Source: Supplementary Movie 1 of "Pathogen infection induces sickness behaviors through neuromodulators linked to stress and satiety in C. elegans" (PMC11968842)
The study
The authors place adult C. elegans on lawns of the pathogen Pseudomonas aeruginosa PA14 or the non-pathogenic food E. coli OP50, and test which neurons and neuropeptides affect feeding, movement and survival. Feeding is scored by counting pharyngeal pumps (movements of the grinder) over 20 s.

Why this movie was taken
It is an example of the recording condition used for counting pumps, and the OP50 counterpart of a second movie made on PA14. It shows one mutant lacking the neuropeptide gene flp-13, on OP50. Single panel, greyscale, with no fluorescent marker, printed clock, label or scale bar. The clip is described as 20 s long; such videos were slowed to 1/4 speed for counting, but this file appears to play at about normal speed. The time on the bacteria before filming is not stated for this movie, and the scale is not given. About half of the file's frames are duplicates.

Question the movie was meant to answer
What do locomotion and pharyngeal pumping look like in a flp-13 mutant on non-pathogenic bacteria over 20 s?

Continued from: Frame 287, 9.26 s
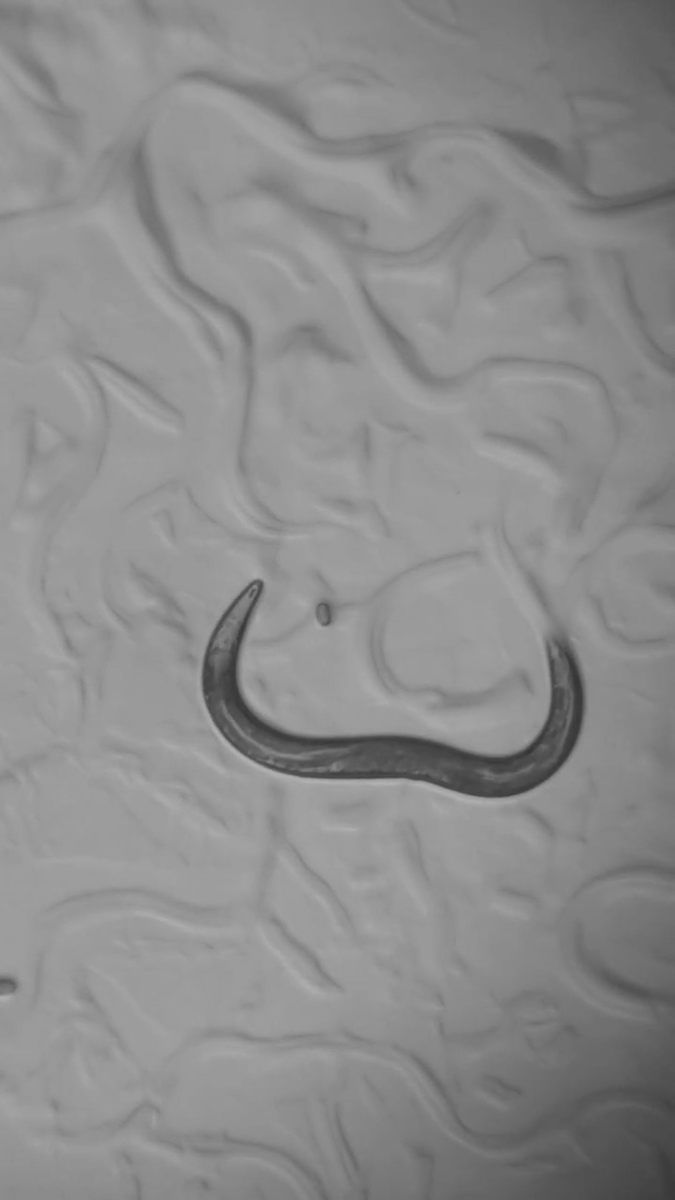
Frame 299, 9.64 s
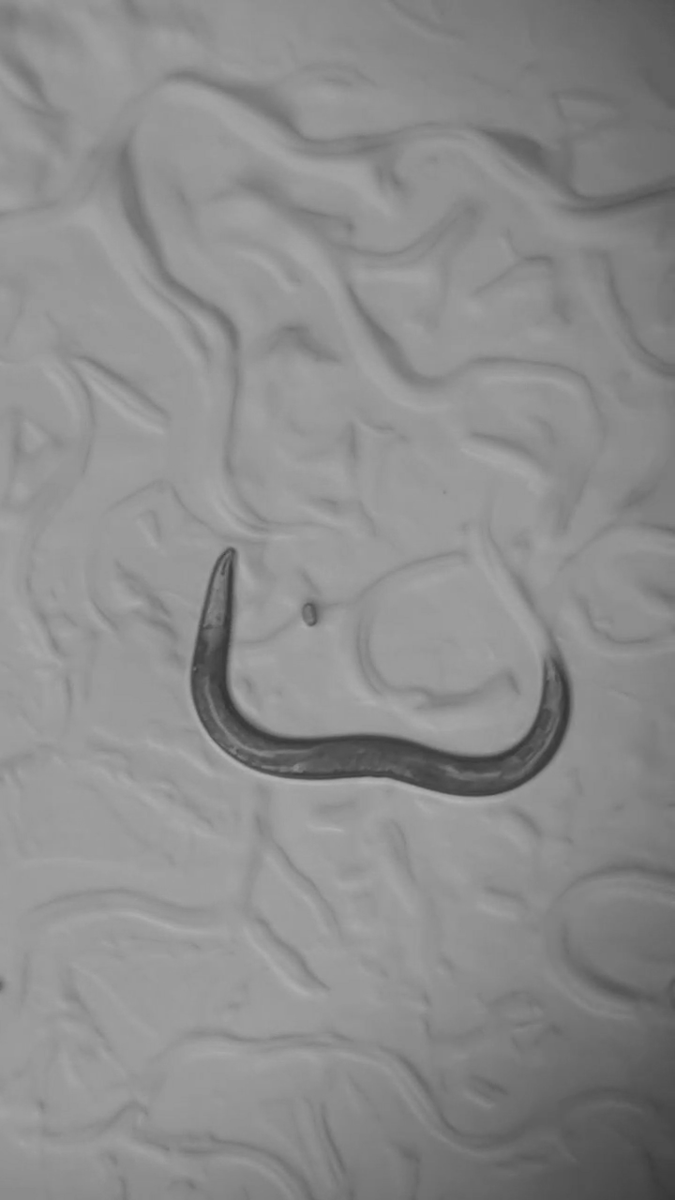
The worm picks up speed a little and swings its head out of the turn. Measured against the stationary egg, the tail tip and the pharynx–intestine boundary each travel headward along the body by about 3–3.5% of body length in 0.38 s, a little over half the pace of the fastest run. Both large bends stay nearly fixed on the agar as the trunk threads through them, so drive from B-type motor neurons has probably partly recovered.

The head uncurls through 9.39 s, tips outward into a small S near 9.45 s, then straightens and leans slightly inward again by 9.64 s. Outer-side head muscles probably contract briefly, then relax. The nose swing reverses within 0.2 s, like foraging, but the front of the neck stays straighter, so the turn stops tightening.

The oval near the mouth becomes a thin dark line but moves with the nose throughout, favouring a real anterior lumen. Its changing look could be head roll. The grinder is visible farther back and shifts from frame to frame, but the interval holds only about two strokes.

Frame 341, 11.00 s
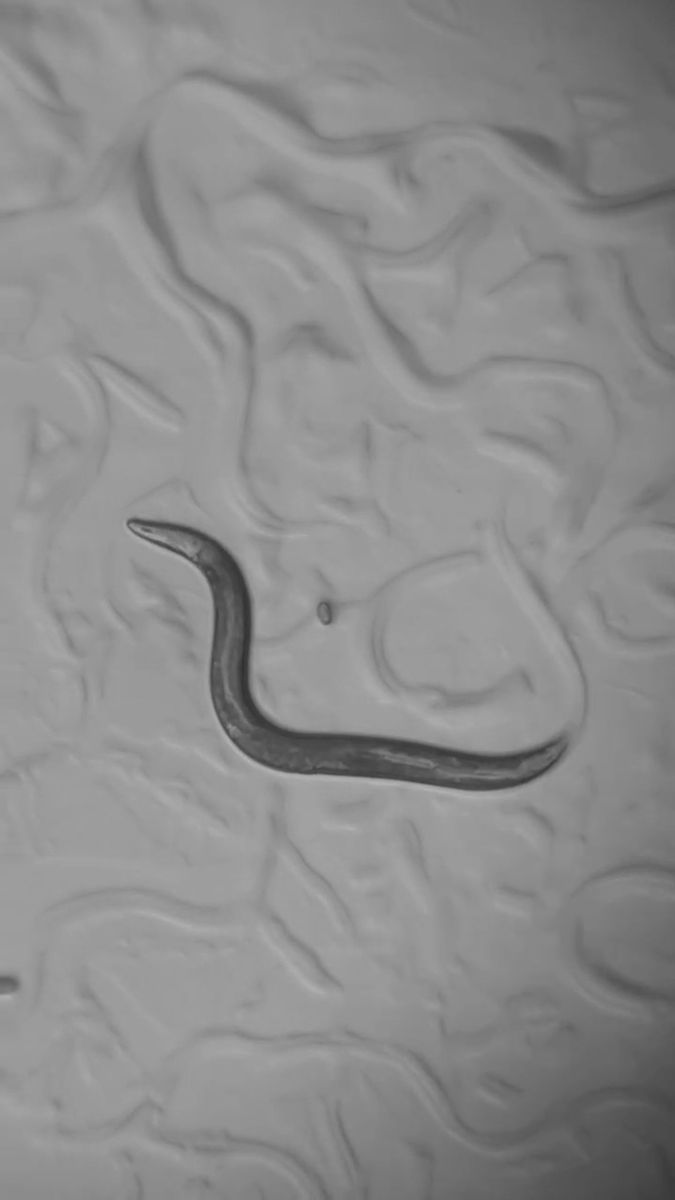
The worm crawls on and starts a true opposite bend, turning its U into an S. The nose first tips outward at 9.87 s and straightens by 10.10 s, like another foraging swing. From 10.32 s the head swings outward again and hooks by 10.55 s, and this time the curve takes in the neck and front of the intestine. The head now points about 80° away from its last heading, so the turn is being reversed rather than tightened. Head motor neurons, perhaps SMD and RMD, probably set this bend and B-type neurons carry it back.

Relative to the stationary egg, the trunk advances along its line by about 12–13% of body length in 1.36 s, slowly at first, fastest around 10.3 s, then slowing. The old neck bend stays fixed on the agar and now sits nearer midbody, while the posterior bend runs off the tail. The nose partly unhooks by 10.78 s, then curls back, so searching rides on the larger bend. The grinder keeps shifting along the terminal bulb near 6 strokes per second, though less distinctly while the neck bends.

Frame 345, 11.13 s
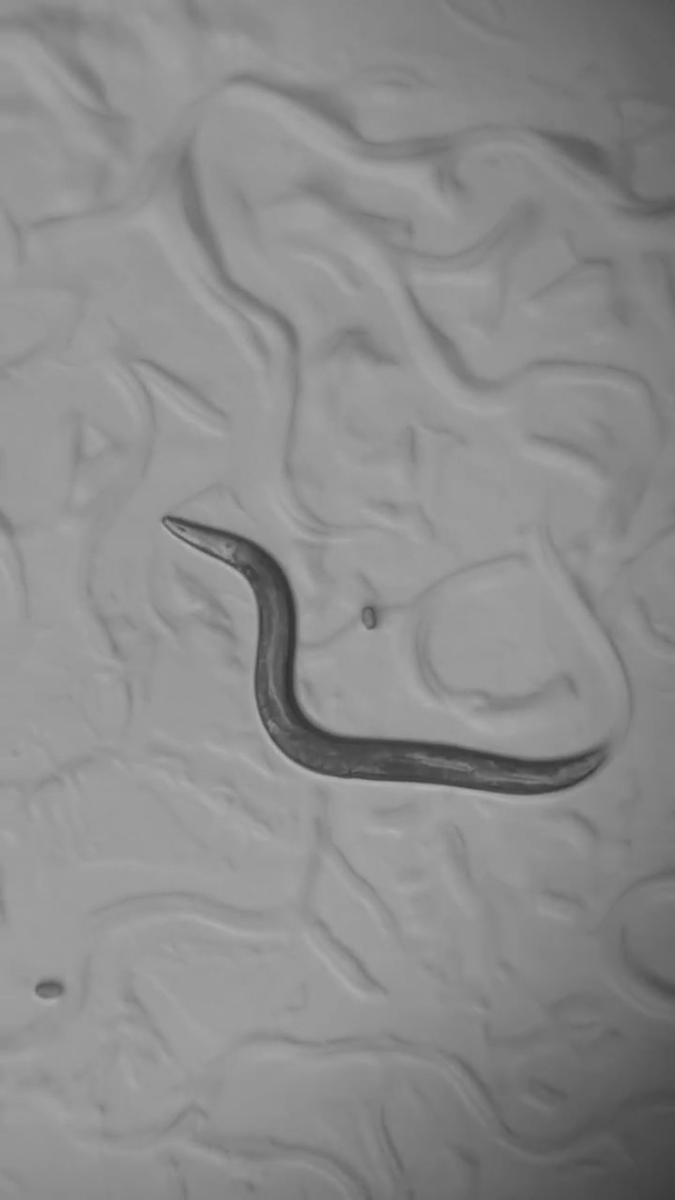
The worm keeps crawling forward, but slowly, and its head relaxes slightly out of the new hook. Relative to the stationary eggs, the tail tip is drawn along its own line by only about 1% of body length in 0.13 s. That is roughly half the pace of the fastest run, though close to measurement error. The midbody bend stays fixed on the agar, so the trunk is still threading through it, probably under weak drive from B-type motor neurons.

The nose changes more. By 11.07 s it has tipped toward the outer side of the new neck bend, and it then advances slightly, leaving the head about 10° straighter. Inner-side head muscles are probably relaxing while their opponents contract. The neck curve remains, so this looks like another foraging swing on top of the larger bend rather than its reversal. The grinder is visible, but this interval is shorter than one pump cycle.

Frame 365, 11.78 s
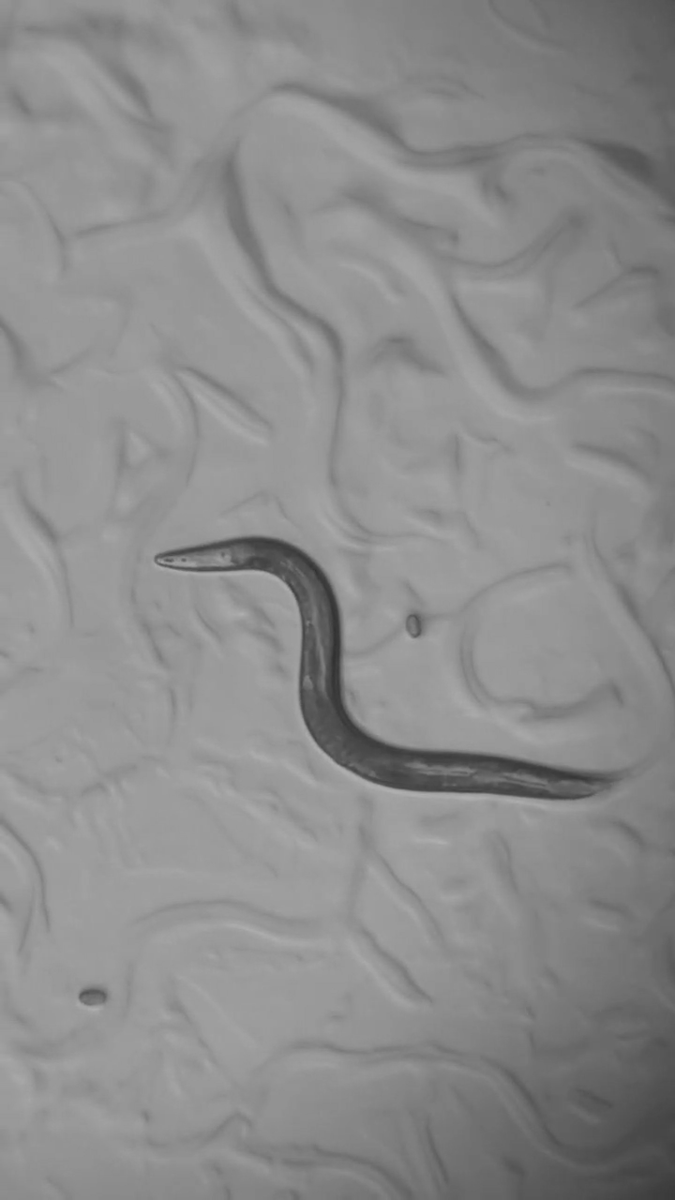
The worm speeds up modestly and builds its opposite neck bend, so the small uncurling in the last note was indeed a passing foraging swing. Relative to the stationary eggs, the trunk is drawn along its line by about 7% of body length in 0.65 s, slowly at first and then faster, for an average near two-thirds of the fastest run's pace. The midbody bend stays fixed on the agar and the last curve at the tail flattens, as expected if B-type motor neurons are passing bends tailward.

The nose curls to the inner side of the neck bend by 11.36 s, uncurls, tips slightly outward near 11.68 s, then straightens. The whole head nevertheless ends about 30° further into the turn, and the front of the intestine now lies within the curve. Head muscles are thus probably making quick searching movements on top of a slower bend. The swings do not interrupt travel. The grinder has become distinct in the terminal bulb and shifts back and forth over successive frames, so pumping accompanies this faster crawl.

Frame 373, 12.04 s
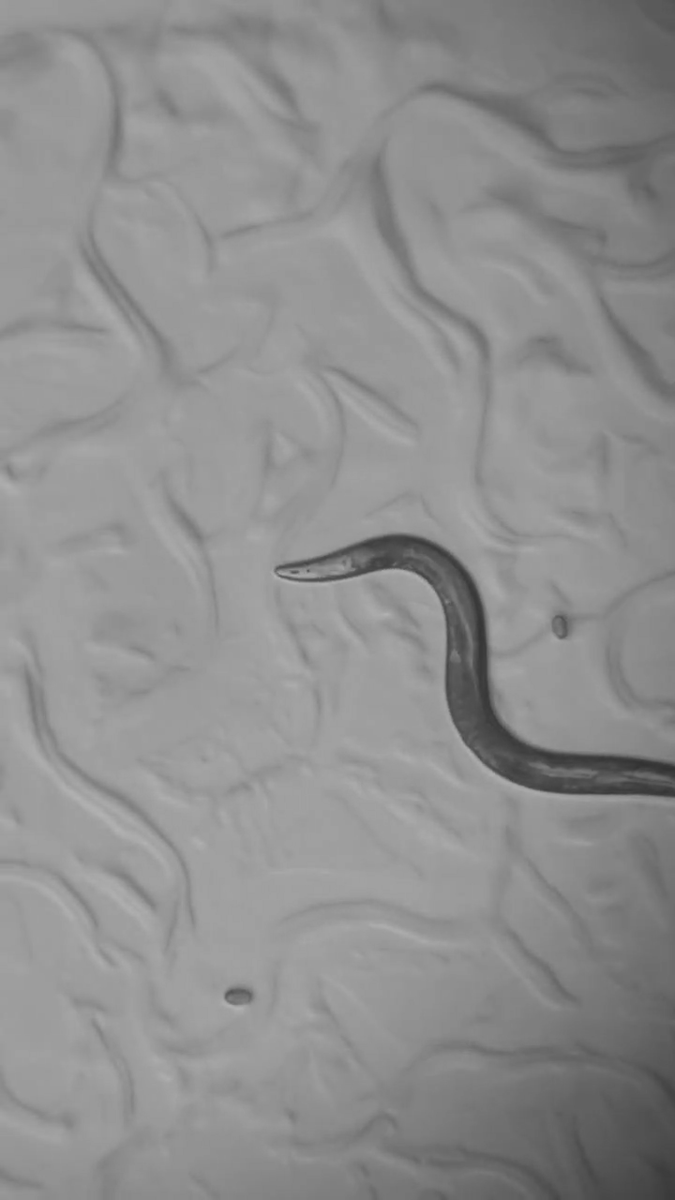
The worm returns to full crawling speed, which suggests that drive from the B-type motor neurons has recovered after several seconds of weaker, uneven travel. Relative to the stationary eggs, a pale internal mark in the trunk slides headward by about 4% of body length in 0.26 s. The pace is nearly even and about equals the earlier fastest run. The midbody and neck bends stay almost fixed on the agar as the body threads through them, so most of the bending is still being turned into forward travel.

The head makes another quick swing: the nose tips toward the inner side of the neck bend by 11.88 s, then straightens outward by 12.01 s, giving the head a faint S. It ends only slightly further into the turn, so head muscles probably made a foraging movement rather than deepening the bend. This time searching coincides with full-speed travel, so the two need not compete. The grinder stays distinct, but the interval holds only one or two strokes.

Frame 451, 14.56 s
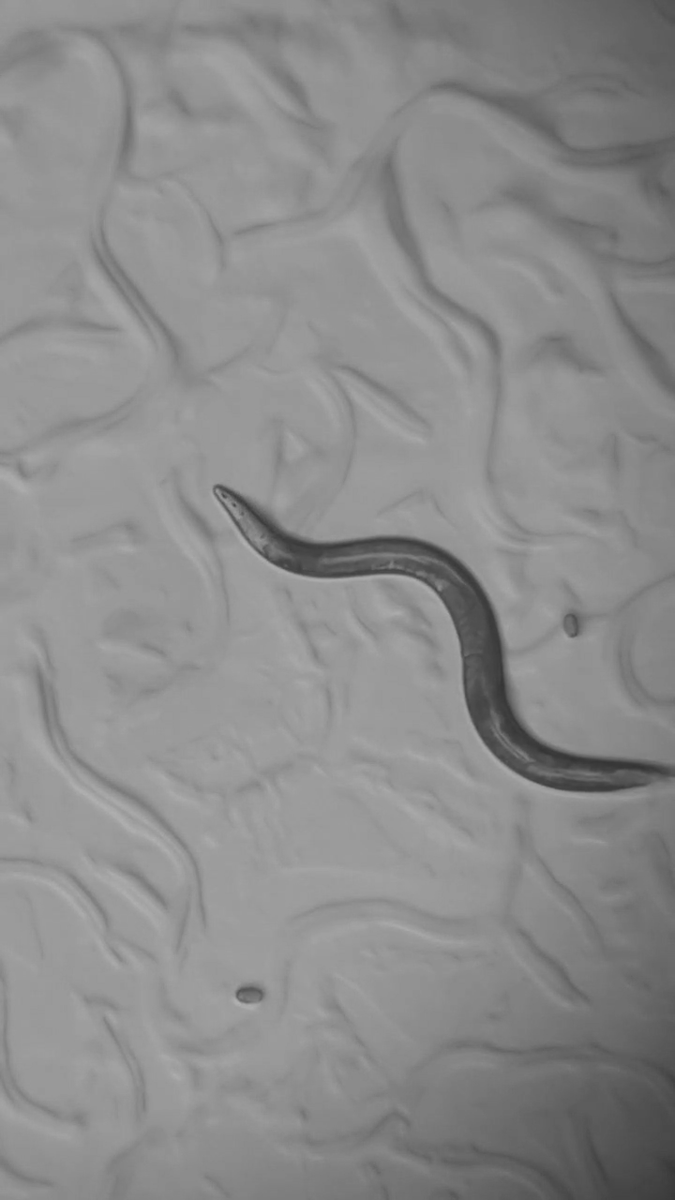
The worm brakes again and then resumes crawling by launching a new opposite head bend, so the full-speed run in the last note was short-lived. Relative to the stationary egg, a pale mark in the trunk moves headward by only about 2–3% of body length by 12.46 s and then barely moves until 13.30 s. It later speeds up, covering about 5% in the final 0.42 s, more than two-thirds of the fastest run's pace. Drive from AVB and B-type motor neurons probably waned and returned, with no reversal seen in between.

During the pause the nose still edges forward as the head straightens. By 13.72 s it hooks toward the outer side of the neck bend, just as the trunk begins to move. The curve then takes in the neck and front of the intestine and turns the head roughly 50°, so this becomes a propagating body bend rather than a foraging swing. The older neck bend stays nearly fixed as the trunk threads through it. The grinder is at its clearest here and makes about 15 regular strokes, near 6 per second, unchanged as the trunk stalls and restarts.

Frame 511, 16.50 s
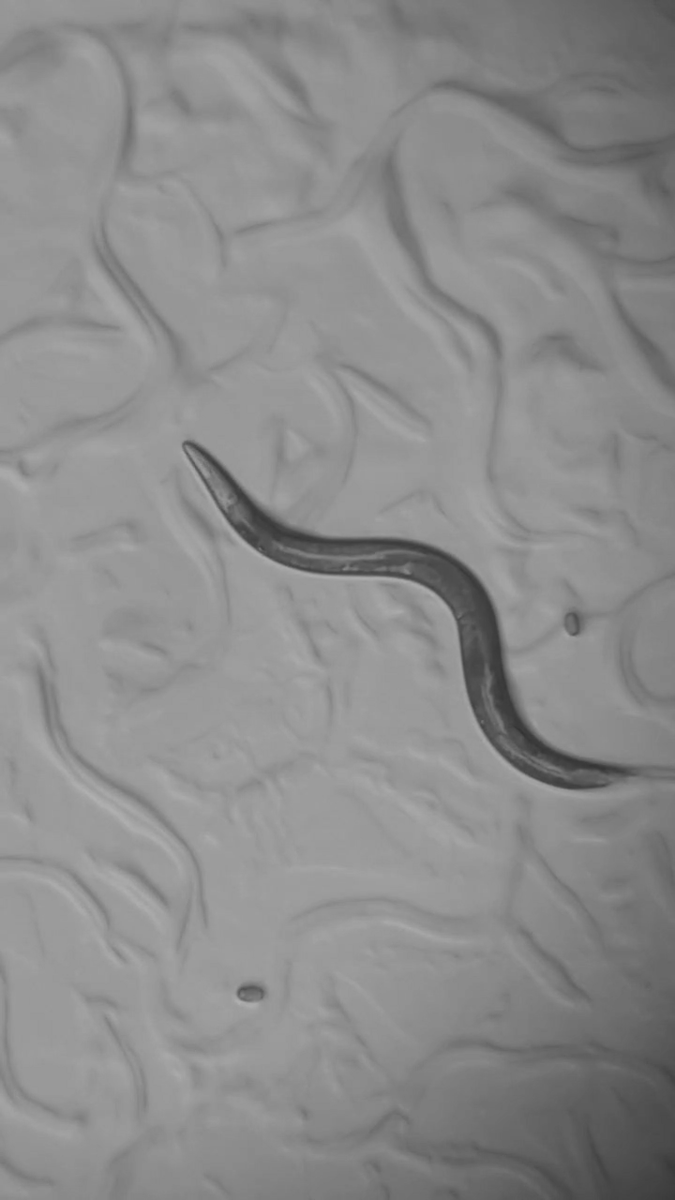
The worm slows to a creep just after launching its new bend, so the pickup in the last note did not become a sustained run. Relative to the stationary eggs, a small slit-like mark at midbody slides headward by only about 6% of body length in 1.94 s, a fifth of the fastest run's pace. It moves in short advances, clearest around 15.2–15.9 s, and then barely moves. All the large bends stay fixed on the agar, so B-type motor neurons are probably giving weak, intermittent drive.

The head stays busier: the nose curls toward the inner side of the neck bend near 15.21–15.4 s and again near 15.9 s, straightening between, then tips outward by 16.50 s. These look like foraging swings, with head muscles acting largely apart from the trunk. The pharynx is busier still: the grinder rocks with about 11 strokes, near 6 per second, while the trunk hardly travels.

The slit is probably the vulva, a ventral landmark. If so, the earlier U-shaped turn was dorsal, which weakens my suggestion of RIV, known for ventral turns.

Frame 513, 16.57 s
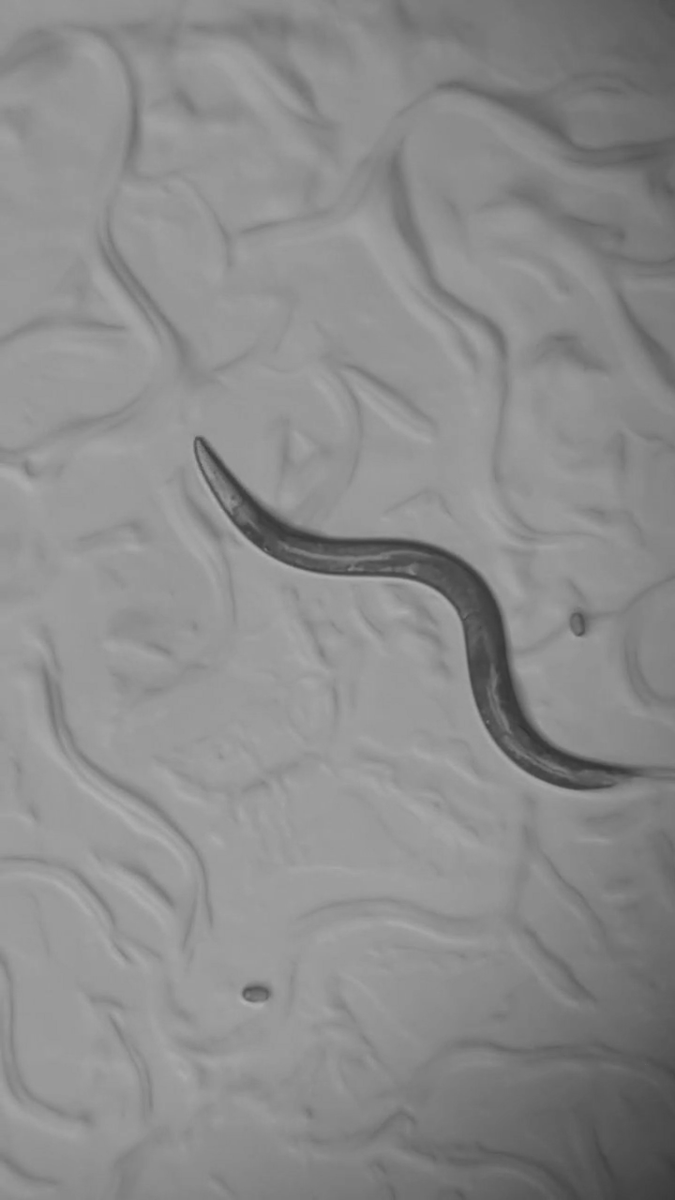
The worm flicks its nose back toward the inner side of the neck bend while its trunk stays at rest, so the outward tip at the end of the last note was the brief foraging swing it seemed to be. Relative to the stationary eggs, the nose moves by about 1.5% of body length and the head turns roughly 10° in 0.07 s or less. The probable vulva and the pharynx–intestine boundary do not shift measurably. If that slit is the vulva, the flick is dorsal, so dorsal head muscles probably contract as their ventral opponents relax, without recruiting the B-type motor neurons that drive the trunk. Whether the bend spreads into the neck is not yet clear.

The dark spot in the terminal-bulb region is the grinder. It shifts forward by about 0.2% of body length relative to the front of the intestine, probably the return half of one pump.

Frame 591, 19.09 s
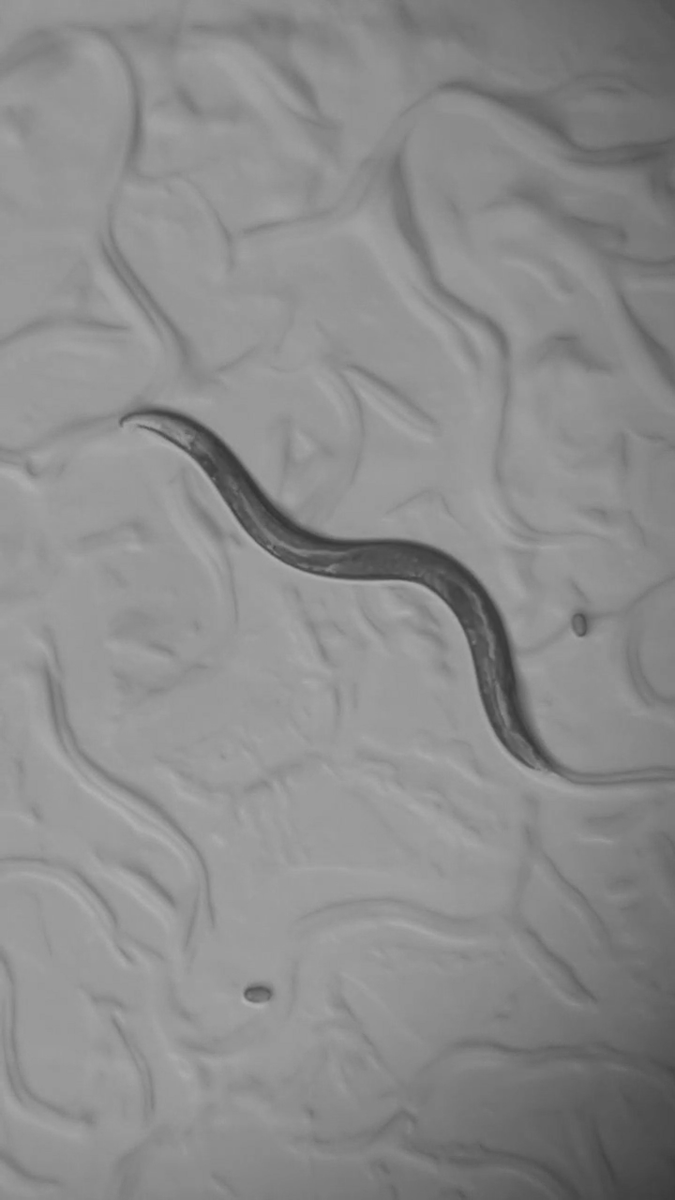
The worm keeps creeping forward and switches its leading bend to the opposite side. Relative to the stationary eggs, the pharynx–intestine boundary moves headward by about 12% of body length in 2.52 s, and the tail follows by a similar amount. That is roughly a third of the fastest run's pace, with one quicker advance from about 17.0 to 17.5 s. The large bends stay nearly fixed on the agar while the posterior one runs toward the tail tip, so B-type motor neurons are probably giving weak but continuing drive.

The flick left open in the last note did not spread: the nose is back outward by 16.99 s, swings strongly inward by 17.41 s, and reverses again by 17.83 s. It then hooks outward several times, partly straightening between, and by 19.09 s the head has turned about 50–60° with the neck following. If the slit was the vulva, ventral head muscles are now probably starting a true body bend. The nose also meets an old groove, which could guide it. The grinder keeps near 6 strokes per second, about 14–15 in all, so the large head swings do not stop pumping.

